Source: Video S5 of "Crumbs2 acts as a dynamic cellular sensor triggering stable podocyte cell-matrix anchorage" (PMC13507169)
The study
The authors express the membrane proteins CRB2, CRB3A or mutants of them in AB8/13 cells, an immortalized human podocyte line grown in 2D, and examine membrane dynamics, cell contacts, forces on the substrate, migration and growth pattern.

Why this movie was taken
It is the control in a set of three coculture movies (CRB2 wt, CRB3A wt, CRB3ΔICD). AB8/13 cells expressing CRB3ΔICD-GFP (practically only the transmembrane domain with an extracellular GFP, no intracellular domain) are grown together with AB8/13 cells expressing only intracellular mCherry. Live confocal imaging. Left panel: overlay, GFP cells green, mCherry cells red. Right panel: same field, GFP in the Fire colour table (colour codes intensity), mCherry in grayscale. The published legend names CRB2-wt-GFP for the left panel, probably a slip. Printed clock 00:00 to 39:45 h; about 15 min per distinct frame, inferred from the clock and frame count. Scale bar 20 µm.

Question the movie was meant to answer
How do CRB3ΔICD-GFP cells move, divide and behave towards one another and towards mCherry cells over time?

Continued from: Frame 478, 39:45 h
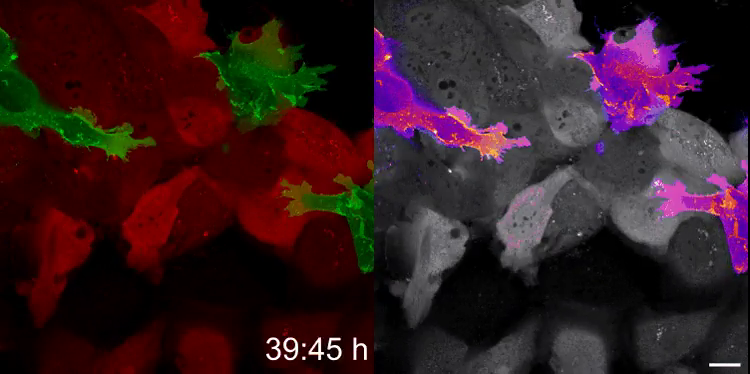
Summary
Cultured podocytes crawl by extending lamellae on some sides while contracting and releasing adhesions on others. CRB3ΔICD-GFP labels this surface activity, including retraction fibres. The smaller GFP cell elongated by 05:00, migrated along and over mCherry cells, then became multipolar by 17:15. It rounded at 22:15, split by 22:45, and by 23:15 two daughters had spread. They crawled apart, joined only by narrow bridges from 24:30 and losing their visible link by 28:00, though when abscission occurred is unclear. The large GFP cell abruptly retracted between 16:45 and 17:15, leaving dozens of fibres, and separated into two bodies at 19:00–19:30: one respread, the other stayed small. This was probably a division, but is not proven.

Among mCherry cells, one appeared to die at 11:15–12:30, the granular one divided at 27:45–28:30, another at 33:00–33:30 and probably a third at 34:00–34:30; the bright cell vanished from view by the end, its fate unresolved. The central substrate gap, about 10,000 µm² at 28:30, closed by 35:00 and stayed covered. Overlaps between GFP and mCherry cells formed and broke throughout, including at 39:45.

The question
The movie answers it partly. CRB3ΔICD cells clearly migrate, repolarise and spread lobes over mCherry cells (00:00, 17:15, 33:30, 39:45). Their contacts turn over without a lasting border; which cell lies on top is often unclear. One GFP division is convincing (22:15–23:15), so losing the intracellular tail does not prevent cytokinesis or respreading. The clearest behaviour between GFP cells is that of these sisters: their broad, brighter contact lasts under about an hour and a quarter (23:15–24:30), after which they separate and never regain it. In the companion CRB2 wt movie, two daughters instead stay joined for about five hours, to the end, with strong CRB2 signal at their interface; the CRB3A wt daughters shown part after roughly two hours. This suggests CRB2 holds sisters together and CRB3ΔICD does not, but it rests on about one division per movie. Unrelated GFP cells never show a clear, sustained encounter here. With so few GFP cells and one field, rates and preferences cannot be established, and the tail's own contribution needs quantification across many divisions.

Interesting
1. GFP cells leave membrane on mCherry neighbours. The sisters' tether, freed at 28:00–30:45, was followed as a clump, a strand and finally a patch to 39:45, so deposition there is fairly certain. Migrating cells in general shed membrane from retraction fibres that neighbours can take up [PMC9023195]; uptake of this remnant is a guess. Confocal stacks, surface-accessible anti-GFP staining and lysosomal markers could test it.

2. The small body that split from the large GFP cell at 19:00–19:30 travelled to the granular mCherry cell, passed to one of its daughters, and at 31:45–32:00 formed a GFP-rimmed oval that excluded mCherry. It may be a failed daughter or fragment being engulfed, a capacity reported for many normal tissue lines [PMC6695441]. Its track is moderately convincing, with a lapse in visibility around 28:00; enclosure is uncertain, as the oval later reached the cell edge. Chromatin labels and stacks would settle it.

3. GFP puncta increase as cells narrow: in the large cell from under 30 to about 150 between 08:15 and 09:45, and in the smaller cell from 19:30–20:15, about two hours before it rounded. Surplus membrane may fold or enter endosomes. The association is moderately convincing, the mechanism uncertain. Membrane dye, endocytic tracers and dynamin inhibition would test it, with stacks to exclude focus changes.

